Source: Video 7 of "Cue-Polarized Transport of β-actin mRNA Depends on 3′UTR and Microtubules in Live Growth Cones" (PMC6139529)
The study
The authors film fluorescently labelled RNA in axons and growth cones of Xenopus laevis retinal ganglion cells, and test how the guidance cue Netrin-1, the 3′UTR of β-actin mRNA and the cytoskeleton affect RNA movement.

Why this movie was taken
It appears to belong to the part on endogenous RNA, not the synthetic β-actin mRNA. Fluorescent UTP (Cy3 or Cy5; which one here is not stated) is injected into early embryo blastomeres and is incorporated broadly into newly made RNA, including mRNA and ribosomal RNA. Eye tissue is then cultured on glass and axons are filmed by spinning-disc confocal microscopy. One panel, one greyscale channel; bright signal is labelled RNA. No drug or cue is mentioned for this movie. The clock runs from 0 to about 20 min 2.5 s; about 462 distinct frames suggest roughly 2.6 s per frame. No scale bar. The file has no descriptive caption, so its identity rests on file number and text.

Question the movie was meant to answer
What forms does labelled RNA take in the axon and growth cone, and how, if at all, does it move?

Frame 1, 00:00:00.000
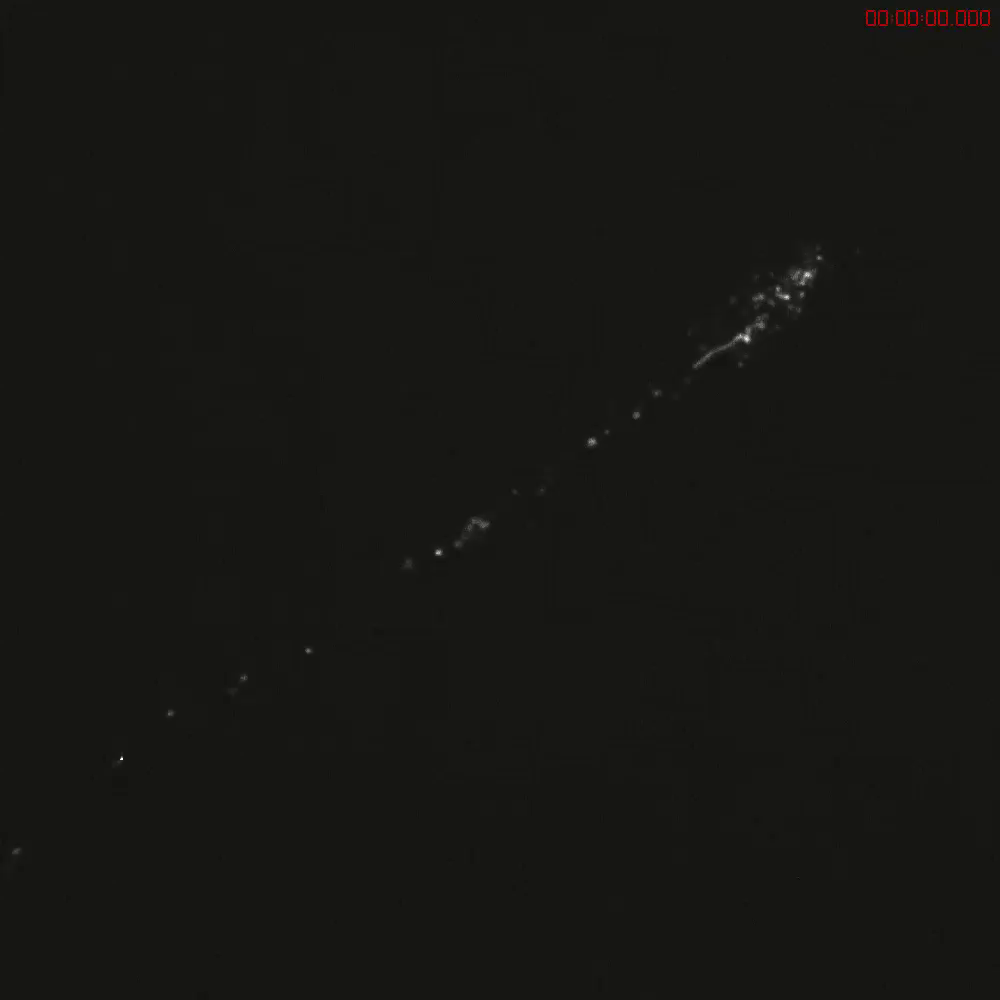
A retinal ganglion cell axon is carrying RNA far from its nucleus and holding much of it in the growth cone, the motile tip that steers the axon. Most of the RNA is made in the soma and packaged with proteins into granules; in other neurons kinesin and dynein move these along axonal microtubules, and in frog retinal axons labelled granules associate with endosomes (PMC6333918). Translation at the tip then lets the growth cone make proteins such as β-actin locally when cues arrive. Because labelled UTP enters both mRNA and ribosomal RNA (PMC5563073), each signal could be either or a mixture, and the cell outline itself is unlabelled.

At the start, the RNA is already sorted into discrete bodies. Single puncta are spaced sparsely along the shaft, with a small irregular cluster partway, whereas dozens of puncta and clumps crowd the growth cone, its centre probably, which suggests that RNA arriving there is retained. At the growth cone's neck lies a continuous, gently curved thread many puncta long, ending distally in a bright knot. It is too extended for a single granule; it may be RNA in or on a tubular organelle, such as an elongated endosome, or granules lined up along a microtubule bundle. A mitochondrion is less likely, because labelled UTP and a mitochondrial marker mark distinct structures in these axons (PMC5563073). Whether any of these bodies is transported, anchored or jittering needs later frames.

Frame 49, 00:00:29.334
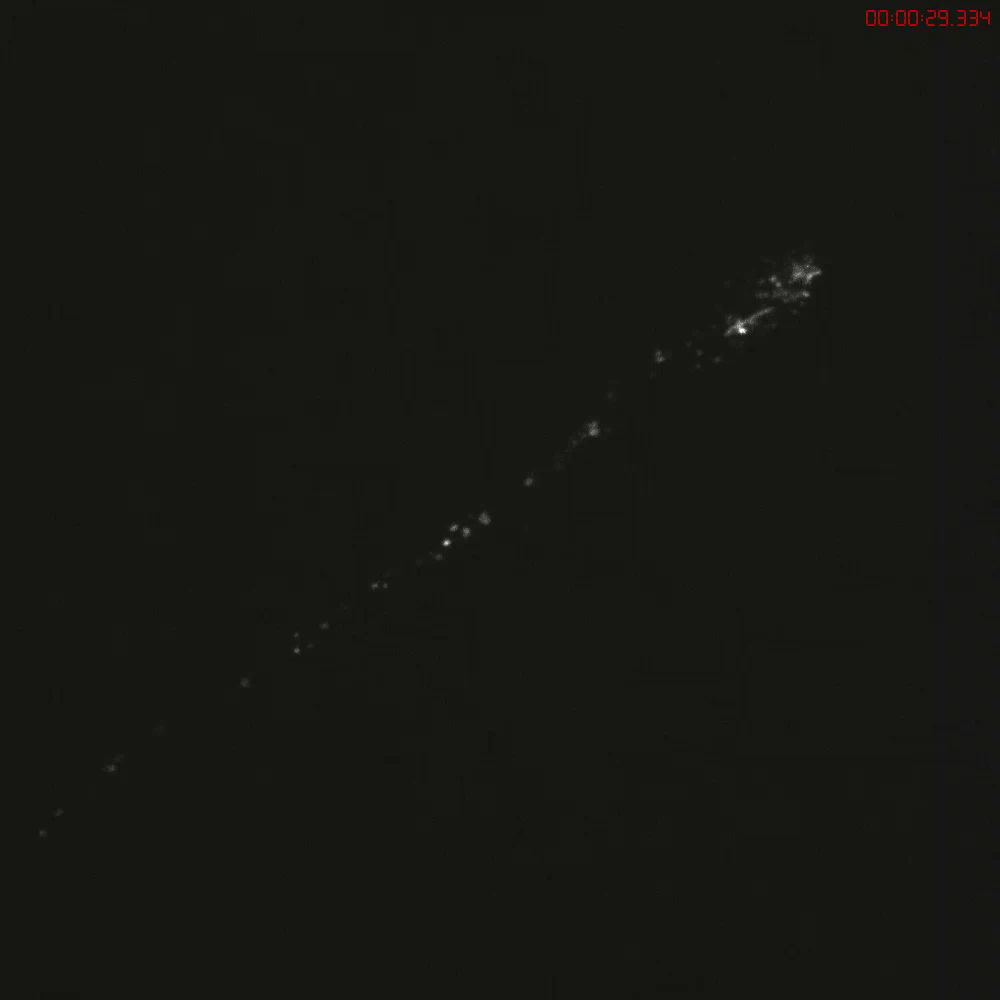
The axon is handling its RNA in at least two ways: some bodies are held while others travel. In the shaft, one bright punctum and another nearer the growth cone stay almost in place for the full 29 s, probably tethered or paused. Fainter puncta around them are rearranged every few seconds, as motor-driven transport would do, though I can't follow individual ones well enough to give a net direction.

The thread stays at the neck with small shifts for about 24 s, then within 5 s lies most of its length further into the growth cone, still about as long. It now extends distally past the bright knot, which barely moved. The knot is therefore probably a separate body, not the thread's end as I described. A coherent slide favours RNA on or in a tubular organelle pulled along microtubules over a row of independent granules, though one thread fading as another appears isn't excluded.

Near the tip, RNA gathers into a bright clump from about 15 s, then spreads again, so retention there is dynamic.

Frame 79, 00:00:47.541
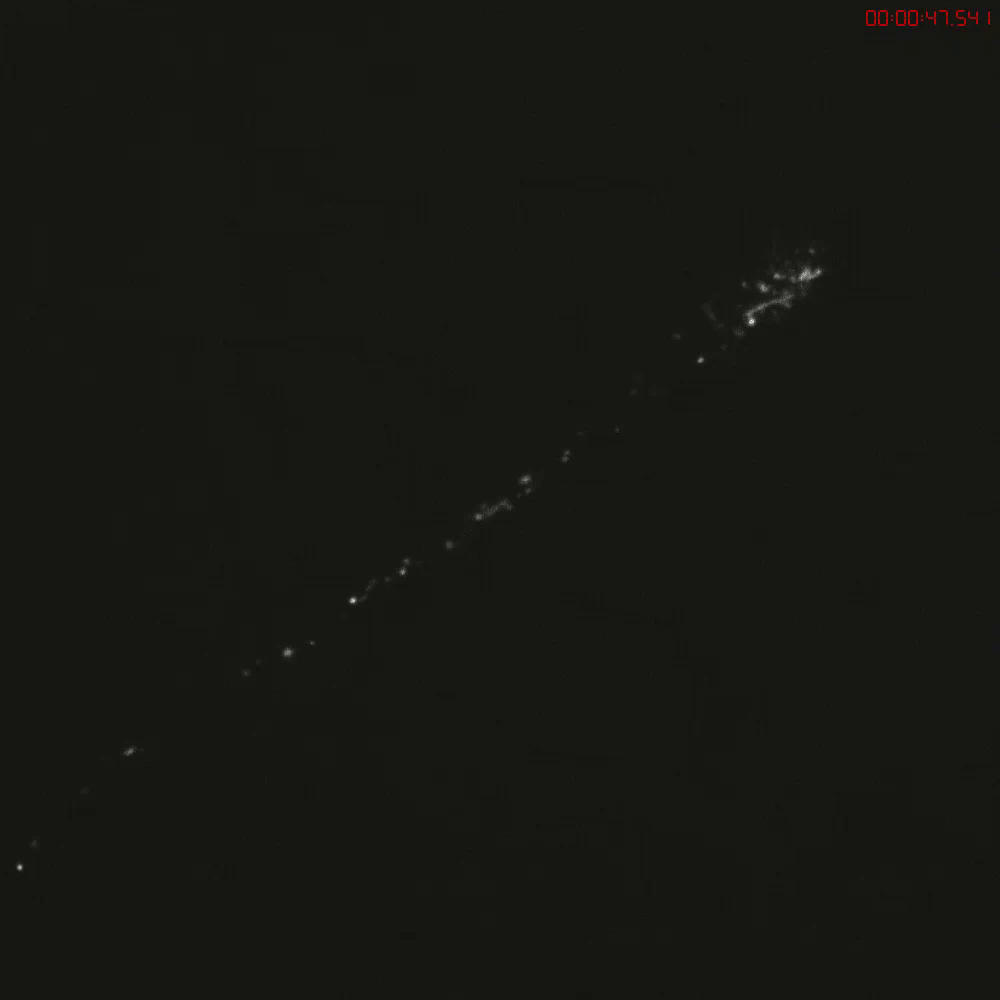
The axon is moving RNA in both directions at once, and at least some bodies that looked anchored were only paused. One bright punctum enters the proximal shaft at about 38 s and advances toward the growth cone at nearly constant speed, crossing roughly a third of the visible shaft in 9 s. Such a long, straight run is far beyond diffusion and probably kinesin-driven. The formerly still punctum nearer the growth cone holds until 35 s, then shifts back toward the soma, as dynein would carry it. Mid-shaft, another bright body probably also runs somaward, then nearly stops for a couple of seconds, while an irregular cluster barely moves until about 44 s.

In the growth cone, the thread keeps its length and creeps distally. The knot advances less and now lies at the thread's proximal end, which supports two separate bodies and slow repositioning. RNA still crowds the tip, so retention persists there despite traffic.

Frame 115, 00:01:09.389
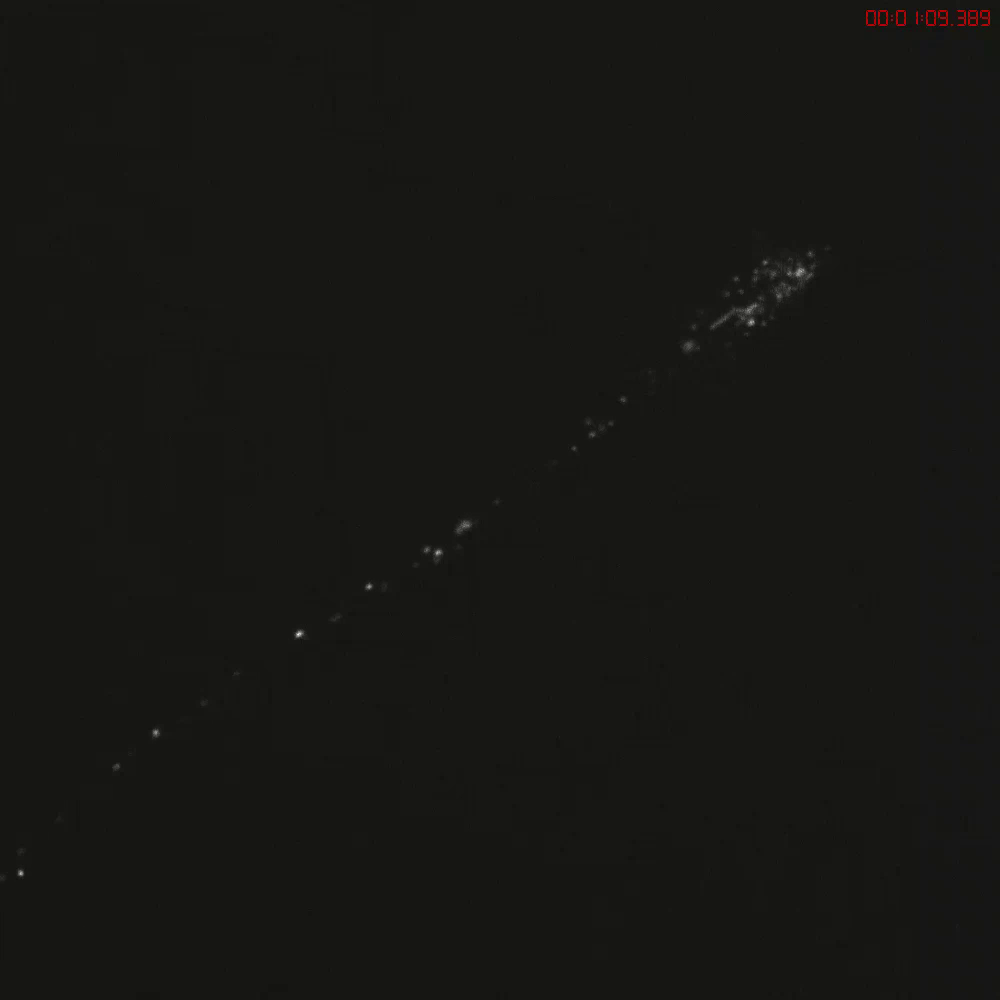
The axon keeps RNA moving both ways, and a body that slides into the growth cone can slide back out. Between about 62 and 69 s the thread shifts somaward by more than half its length, straightening but staying about as long. The knot barely moves, so the growth cone is not carrying everything along. This reversal further favours a tubular carrier with opposing motors, perhaps an elongated endosome, and shows that the earlier distal creep was not a steady advance.

In the shaft, a very bright body runs toward the growth cone from about 51 to 58 s, passing slower puncta. A dimmer, blurrier body, probably the same one drifting out of focus, then pauses for a few seconds before one like it reaches the neck. Mid-shaft, the cluster resolves into a row of puncta by 51 s, so it was several bodies; a later cluster there probably creeps somaward. RNA near the tip spreads from a compact clump into many separate puncta, still mostly held within the growth cone.

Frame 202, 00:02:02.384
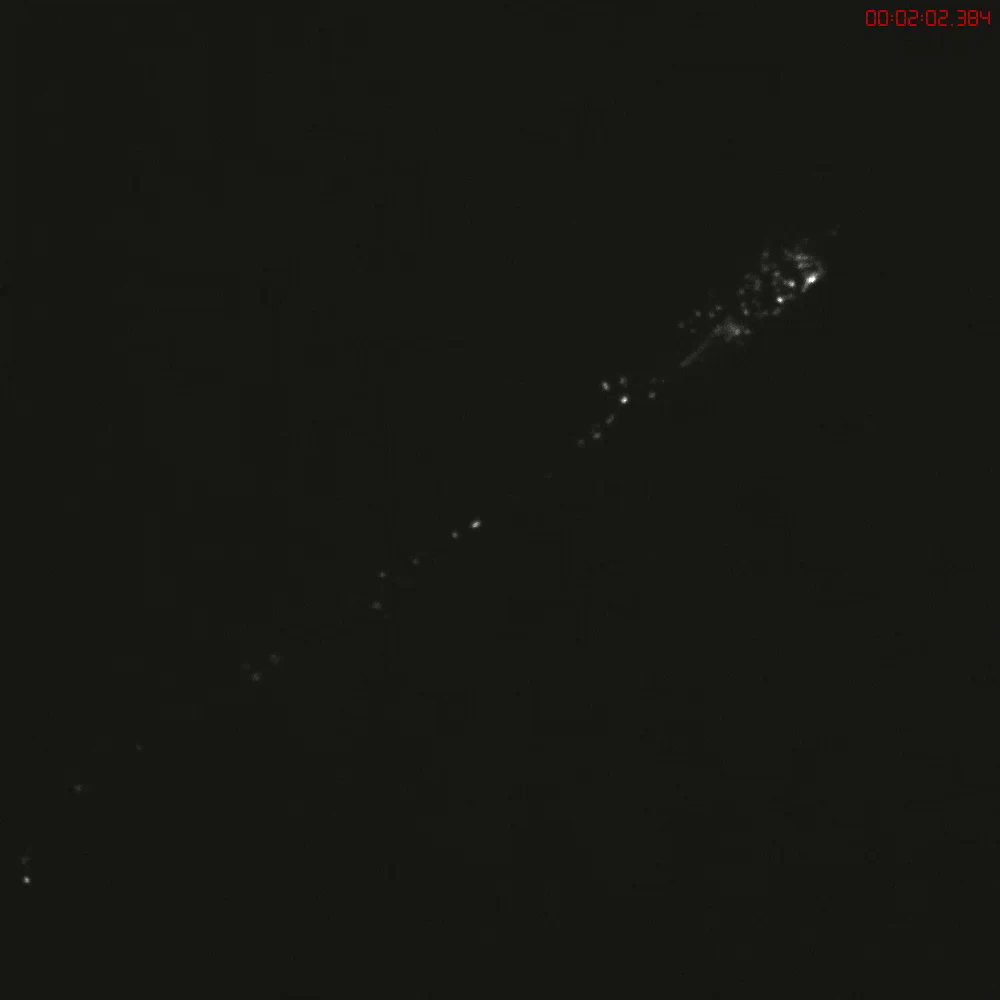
The axon keeps pulling the thread back toward the soma, now about five times more slowly: over these 53 s it retreats by most of its own length into the neck. Its length is roughly kept, but it is fainter by the end. Stop-and-go or opposing motor activity on a tubular carrier would explain the two speeds. The whole axon is not sliding, because the tip and a bright punctum in the proximal shaft stay nearly fixed. The knot is no longer distinct from a hazy patch at the thread's distal end, so I can't tell whether it moved or defocused.

The growth cone takes in a very bright body, probably the one that ran down the shaft. It sharpens at the neck by 1 min 11 s, passes the thread, reaches the distal edge between about 1 min 31 s and 1 min 37 s, and remains there with a short tail. Imported RNA therefore can reach the edge and be held there, perhaps by actin or microtubule ends. From about 1 min 48 s a faint punctum lies ahead of the tip crowd and drifts back toward it, probably inside a filopodium.

In the distal shaft, another bright body reaches the neck by about 1 min 49 s, then turns back and retreats by nearly a tenth of the visible shaft within about 8 s. One cargo thus switches direction at the growth cone's entrance, as it would if kinesin and dynein shared it.

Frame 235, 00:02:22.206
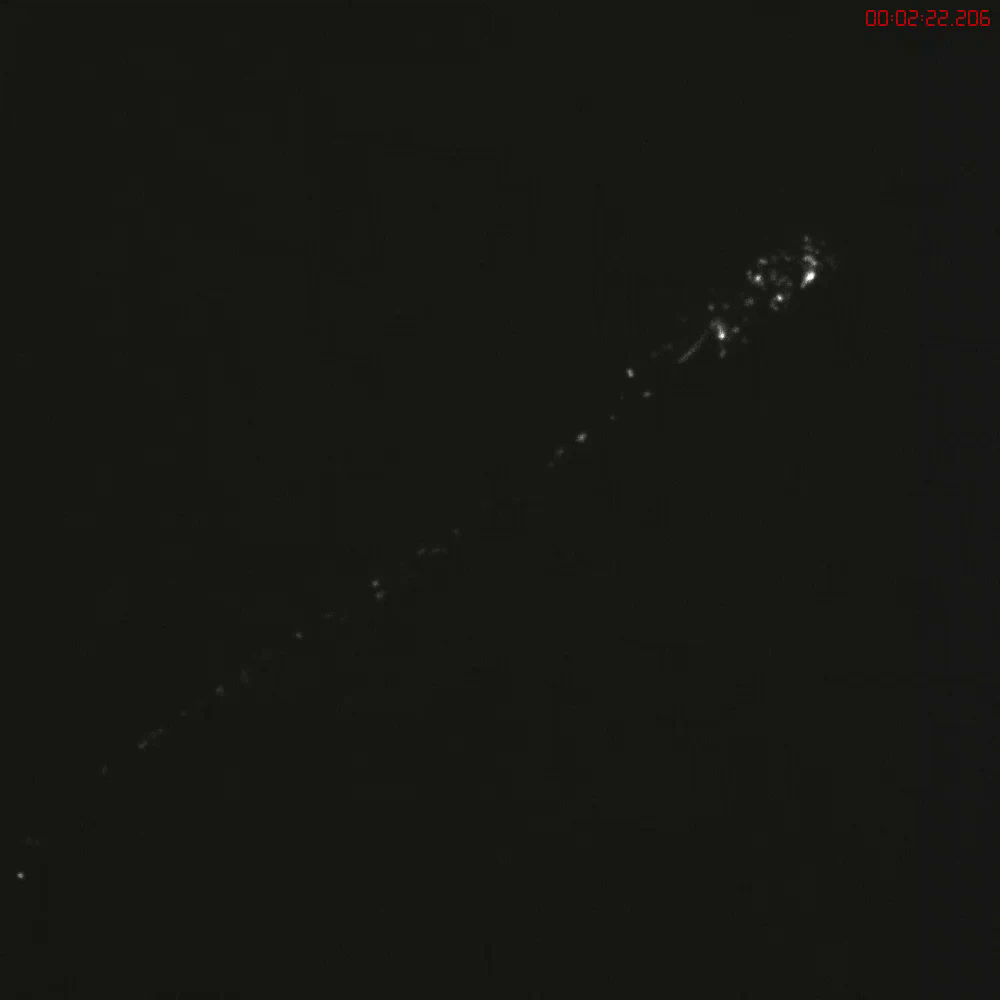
The axon has parked its thread, with no further somaward slide in these 20 s: it lies in the neck at nearly the same place and length, its distal part slightly curved. Its carrier has probably paused, with its motors detached or balanced, or been tethered. At about 2 min 13 s a brief focus shift dims most puncta while the thread and a compact bright knot at its distal end stay visible, so these two probably sit at a different depth in the neck. The knot I lost in the haze was therefore probably defocused rather than moved.

In the growth cone, the very bright body keeps its place and short tail at the distal edge, now for about 45 s, and a second bright punctum behind it also holds. These look anchored, while dimmer puncta around them rearrange. Along the shaft, puncta positions change within seconds, but the proximal one barely shifts. Traffic and retention thus coexist, though the focus change prevents me from assigning net direction.

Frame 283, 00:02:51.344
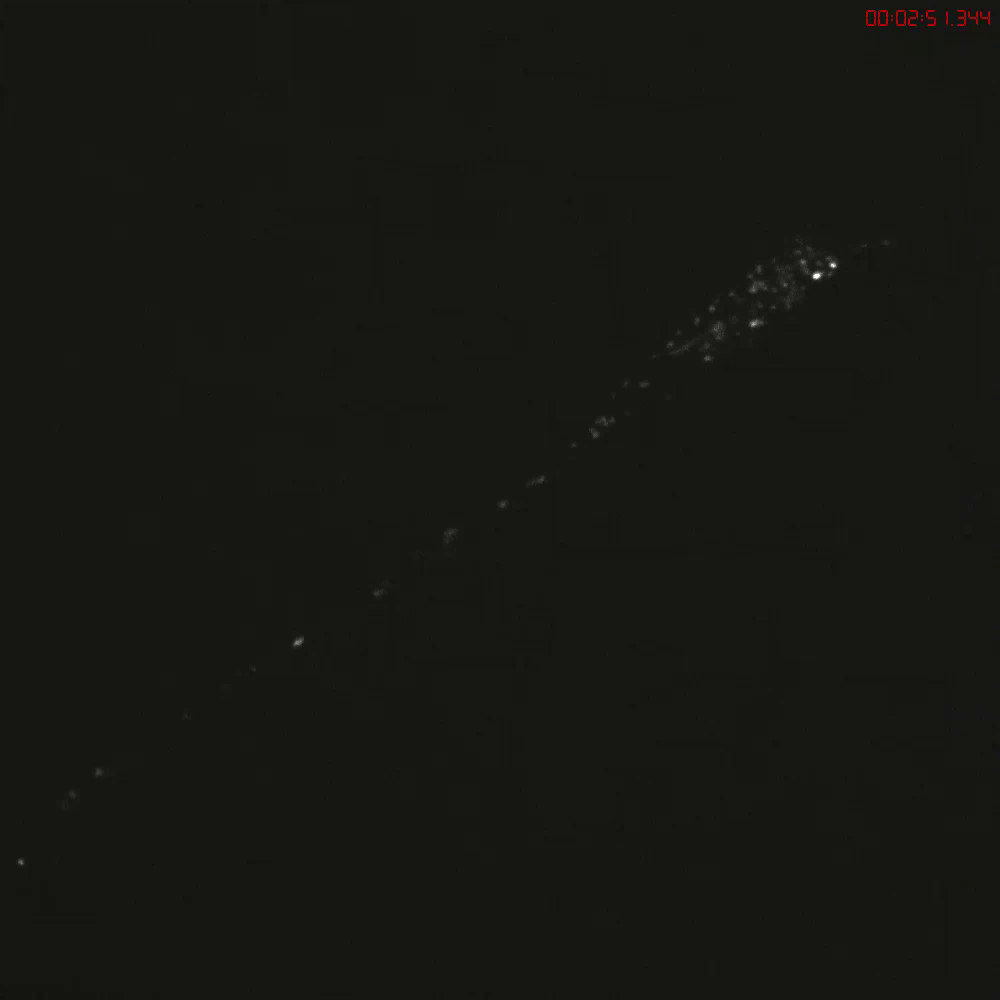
The growth cone is letting a little RNA past the distal edge where most of it is held. From about 2 min 37 s, faint puncta lie ahead of the crowded tip, and they are slightly further out by the end. They have probably entered a filopodium or a narrow leading extension, perhaps along an invading microtubule. Because the cell outline is unlabelled, I can't tell whether the axon itself advanced.

Just behind them, the very bright body still sits at the edge but has lost its tail, and a second compact body now lies beside it. It may have split, or a neighbour may have brightened or arrived. Further back, a bright punctum slides somaward until about 2 min 37 s and then stops, so RNA held in the growth cone can be released and caught again.

The thread stays parked at the neck, though dimmer. Its knot has faded into haze, consistent with defocusing. In the proximal shaft, a bright body probably runs about a fifth of the visible length toward the growth cone in the last 6 s, so delivery continues.

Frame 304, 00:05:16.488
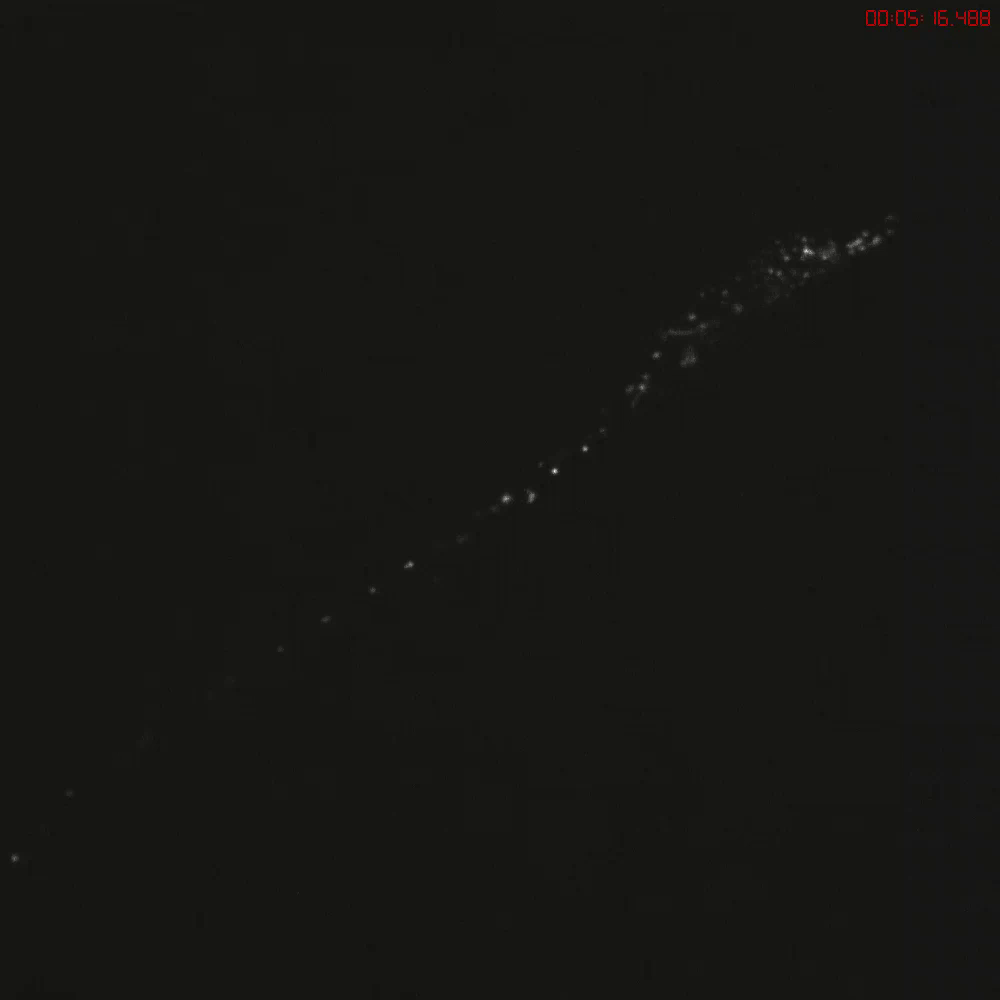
The growth cone has redistributed its RNA store forward, probably because cytoplasm and microtubules have invaded a leading extension and begun to consolidate it. At 3 min 2 s only faint puncta lay ahead of the crowd, with the two very bright bodies still at its edge. By 5 min 16 s many puncta fill the narrow extension, neither body remains recognisable there, and RNA behind has thinned. The outermost RNA is only slightly further out and the proximal punctum has hardly moved, so this looks more like filling of an existing process than bulk sliding. I can't follow the intervening two minutes.

Before that, the shaft's bright body runs about a third of the visible shaft toward the growth cone by 3 min 0 s, then backs up by 3 min 2 s, suggesting kinesin and dynein share one cargo. The thread fades early; one of similar length lies at the neck at 5 min 16 s, perhaps the same one refocused.

